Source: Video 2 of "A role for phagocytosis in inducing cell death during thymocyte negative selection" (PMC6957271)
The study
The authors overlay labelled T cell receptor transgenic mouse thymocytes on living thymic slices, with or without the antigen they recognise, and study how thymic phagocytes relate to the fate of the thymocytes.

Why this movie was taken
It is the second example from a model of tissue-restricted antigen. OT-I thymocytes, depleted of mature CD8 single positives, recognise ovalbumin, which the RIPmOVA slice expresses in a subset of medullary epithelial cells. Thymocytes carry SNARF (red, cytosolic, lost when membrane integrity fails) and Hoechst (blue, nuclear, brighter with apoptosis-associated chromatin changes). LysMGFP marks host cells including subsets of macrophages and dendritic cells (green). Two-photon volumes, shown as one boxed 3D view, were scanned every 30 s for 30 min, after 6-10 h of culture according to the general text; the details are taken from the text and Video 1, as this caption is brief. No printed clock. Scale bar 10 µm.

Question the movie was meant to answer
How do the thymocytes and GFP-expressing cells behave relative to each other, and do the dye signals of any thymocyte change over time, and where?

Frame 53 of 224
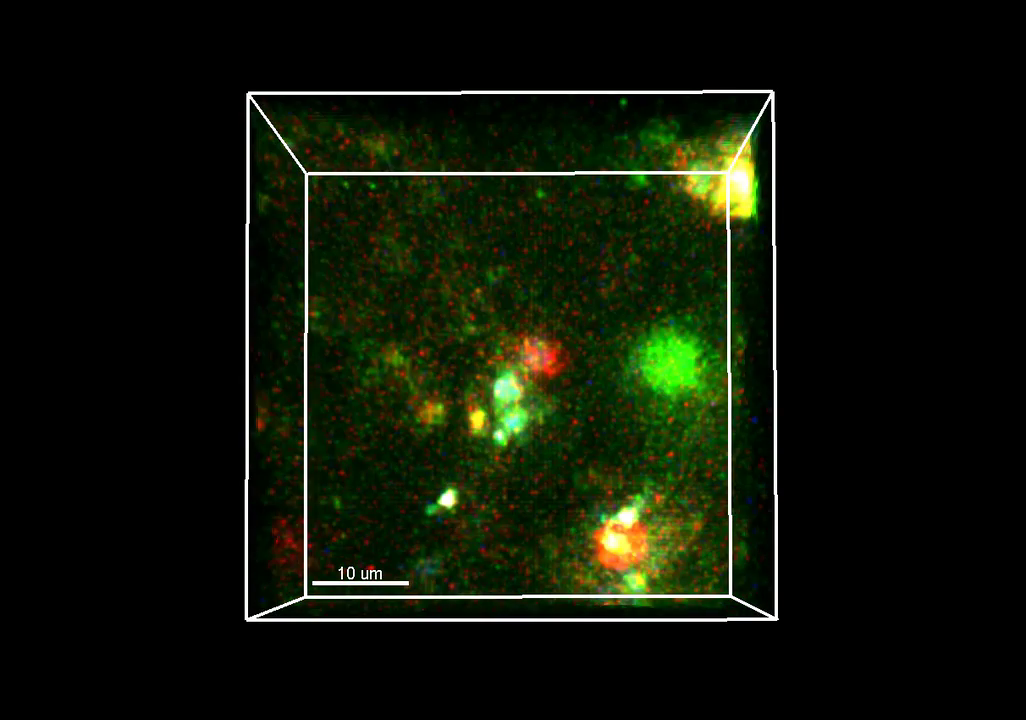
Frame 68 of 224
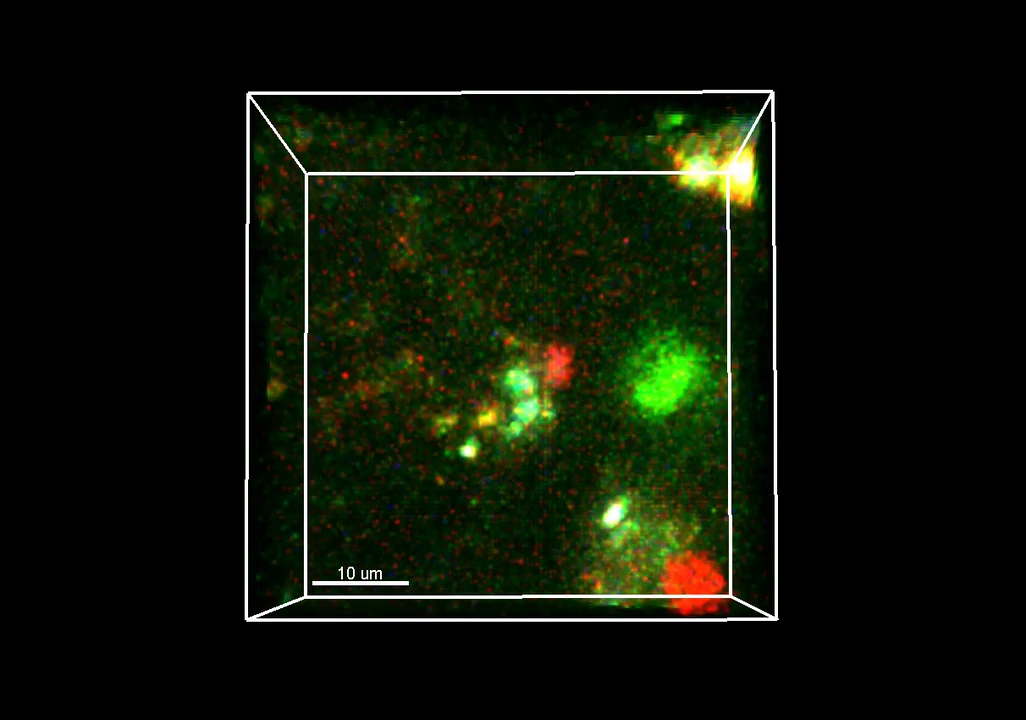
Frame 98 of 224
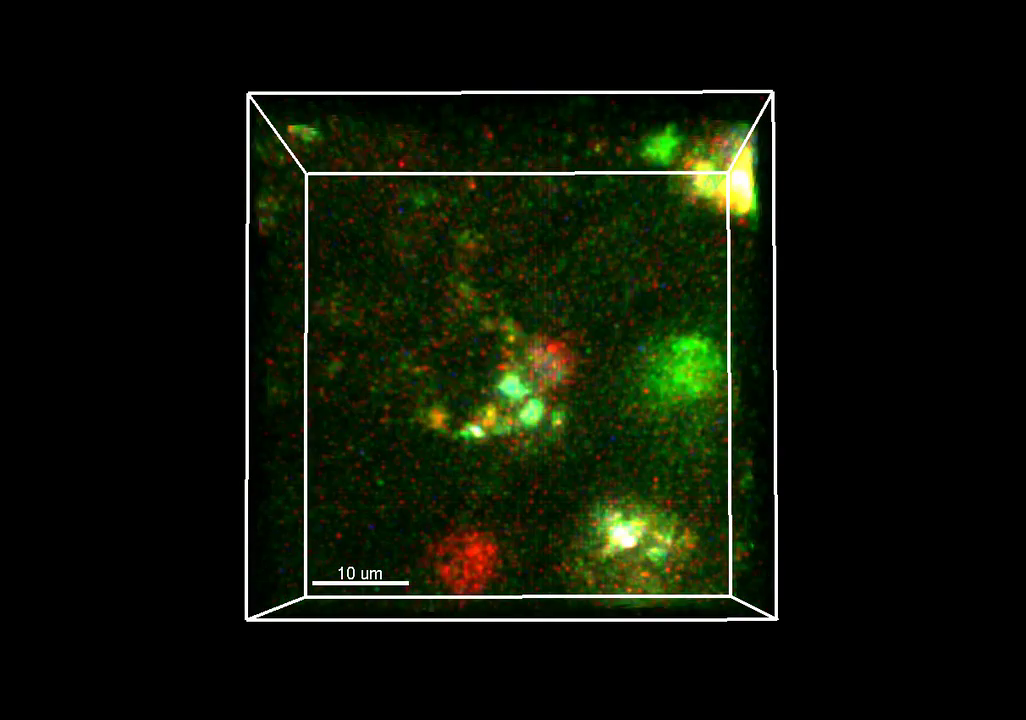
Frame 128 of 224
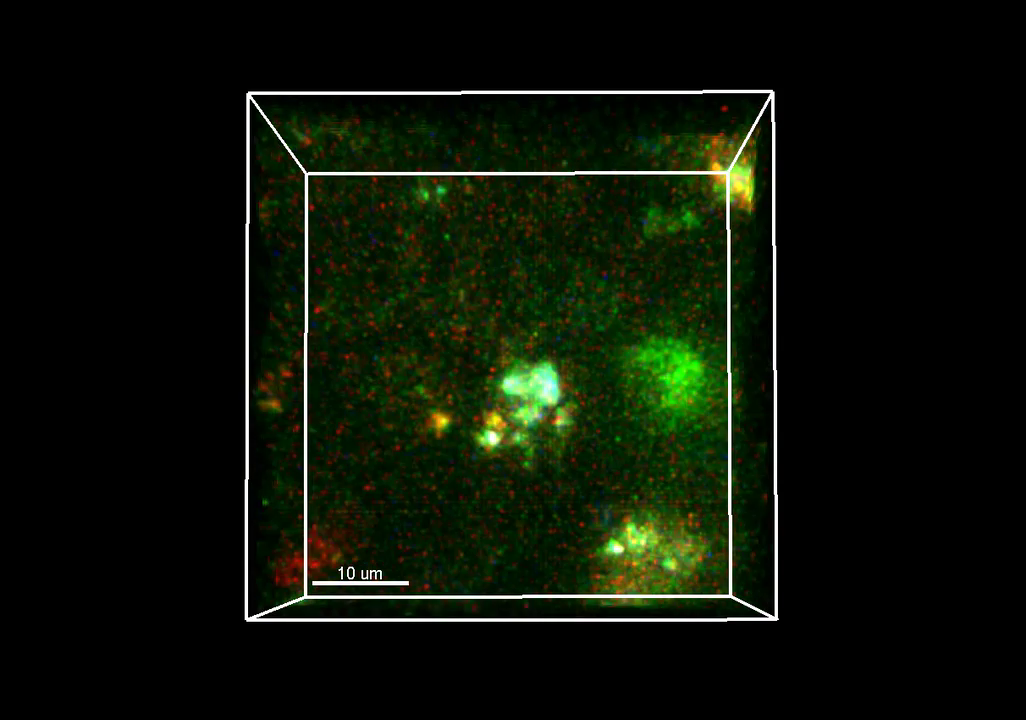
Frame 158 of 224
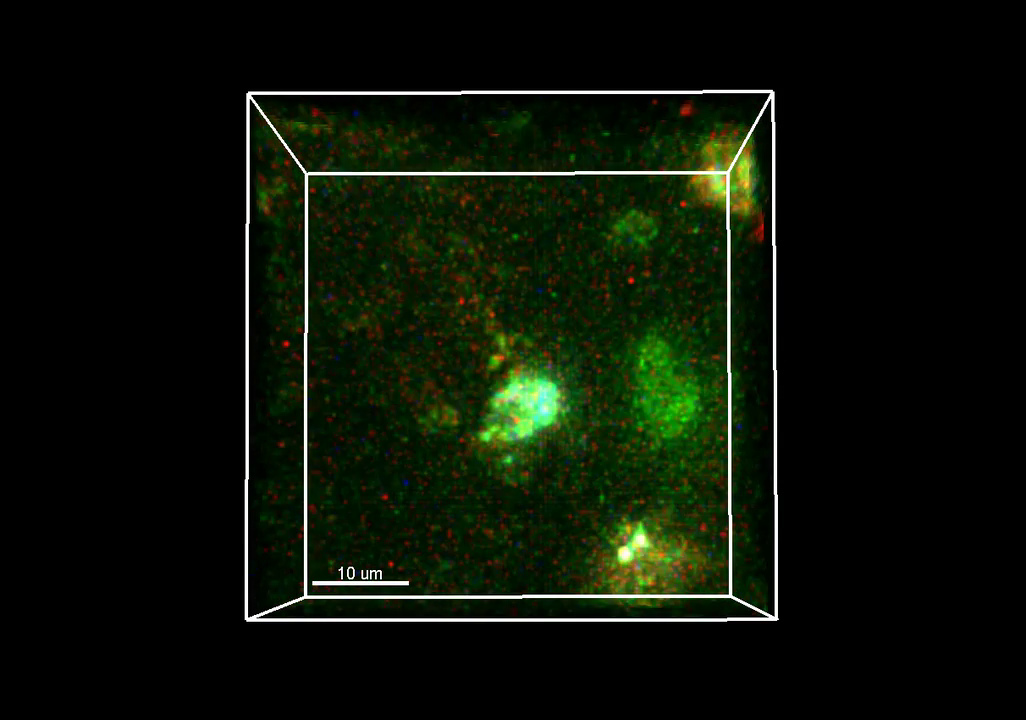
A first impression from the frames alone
SNARF is lost in place before the strong Hoechst rise, at a host cell touched since the first scan. The body keeps SNARF beside the granular cell through the early movie, turns grey-centred with a partial SNARF rim (frames 95-102), is almost SNARF-free by 108-114, and only then becomes a bright Hoechst-rich lobe (128-146). In textbook apoptosis chromatin condenses while the plasma membrane still holds, and the membrane fails late. If the order here is real, the membrane or cytosol may be breached at or inside the phagocyte before full condensation, so the phagocyte could contribute to death rather than only clear a corpse. The early Hoechst tinge leaves open that apoptosis had already begun.

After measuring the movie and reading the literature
Dying thymocyte dims, then brightens, beside a phagocyte
In two of two movies, a thymocyte-derived body held against a phagocyte lost its cytoplasmic dye about three to four minutes before its DNA dye flared, but the DNA dye was already raised well before that, so the cell was probably already dying.

What cannot be tested comes first. No movie without antigen or without phagocytes is available, there is no caspase, phosphatidylserine or pH marker, and a projection cannot show whether the body is inside the host cell. Cause is therefore untested.

The described body is real: a small object containing SNARF, the cytoplasmic dye, pressed against a granular host cell. From scan 8 to 23 its red is steady. Red falls to half by scan 25-26, and the large rise in Hoechst, the DNA dye, has its midpoint at scan 33-34, about four minutes later. Shifting and resizing the measuring disc kept this lag in 200 of 200 draws. Blue stayed flat during the red loss and adjacent granules fell much less. Another red body in the movie does dim without Hoechst change, so red loss alone would not have been enough; the local control and the later flare carry the case.

The word 'before' applies only to the second, large Hoechst rise. Live thymocytes here have nearly no blue, whereas this body shows a blue core inside a red shell long before SNARF fades and is about 4 µm wide against 7 µm. That comes close to the reader's own refuting condition. Identity before scan 8 is inferred, as the body could not be placed at scan 7.

Video 1 repeats the order, with a lag of about three minutes and raised blue from the start, making 2 of 2 bodies. It differs in two ways: the body is not clearly smaller than live cells, and its blue falls with red before the flare, while the host cell also dims. Both examples were selected by the authors. Figure 2b prints a dim-red then white series.

SNARF loss need not mean membrane rupture, because SNARF dyes sense pH (established knowledge). The late signal is white and clipped. Phagocytes can also hold Hoechst from earlier meals, and the GFP marks both macrophages and some dendritic cells, so the host type is unknown.

The idea is the paper's own: death in contact with or inside phagocytes, which induce it, supported at population level by Annexin V block. The 2013 paper says engulfment precedes permeabilisation and condensation and calls phagocytes possible 'executioners'. It treats the two dye changes as coincident; the lag here is a small, unplotted detail.

Conclusion: order of the large changes confirmed in 2 of 2 bodies, Hoechst rising only afterwards not confirmed, phagocyte causation untested and already proposed in print.

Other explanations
1. SNARF dims by phagosome acidification or proteolysis, not by membrane breach. For: SNARF dyes are pH-sensitive (established knowledge); gradual fading in 2 of 2 bodies. Against: no pH marker or second emission band; untested. About 0.4, not exclusive of the best explanation.
2. A truly viable thymocyte is killed by the phagocyte, membrane first and nucleus second. For: order of the large changes in 2 of 2; the paper's population data on depletion and Annexin V block. Against: Hoechst raised before SNARF loss in 2 of 2. About 0.1 for this body.
3. The late lobe is a granule or another object moving over the place. For: shift at scans 27-28, broad late spectrum (red/blue 0.8-0.9; granules 1.2). Against: a blue body is traceable through scans 24-34 beside separate granules, and Video 1 repeats it. 0.12.
4. Depth, focus or bleaching. For: another red body in this movie dims without Hoechst change, and host signal drops in Video 1. Against: granules beside the body fall far less, and its blue is steady. 0.05 as the whole cause.

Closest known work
Nearest: PMC3660248 (opened), same laboratory and dyes, F5 thymocytes with added peptide. Death scored by blue/red ratio; 31 of 31 in contact with or enclosed by phagocytes; engulfment precedes permeabilisation and chromatin condensation; phagocytes proposed as 'executioners', lysosomal DNases suggested. Left as new: it calls the two dye changes coincident, whereas 2 of 2 bodies here show a 3-4 min lag of the large Hoechst rise.
PMC6957271 (source, opened): same claim, tissue-restricted antigen.
PMC9205596 (opened): fly germ cells acidified in phagocytes before DNA fragmentation; other organism and markers.
PMC7612538 (opened): corpse acidification peaks about 25 min after uptake in fly embryos; slower than the fading here, and does not address SNARF.
PMC7609743 (opened): Fas-driven thymocyte death in slices; caspase, phosphatidylserine, then membrane loss, population level.
PMC4867531 (not opened, abstract only): worm cell death needing both caspases and engulfment.

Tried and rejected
Repeated frames: 60 scans analysed as scans. Disc placement as the cause of the lag: rejected, 200 of 200 draws positive in each movie; this tests placement only, not identity. Red bleed into blue: rejected, live cells have high red and almost no blue. Return of SNARF after scan 37: not supported, red/blue stays 0.8-0.9; but the correction factor comes from scans 32-36 and assumes SNARF is gone by then. Global focus or bleaching as whole cause: rejected for this movie, contributes in Video 1. General shrinkage: withdrawn as a rule, since Video 1 does not show it. Literature on separate SNARF and Hoechst timing in killed T cells: nothing relevant.

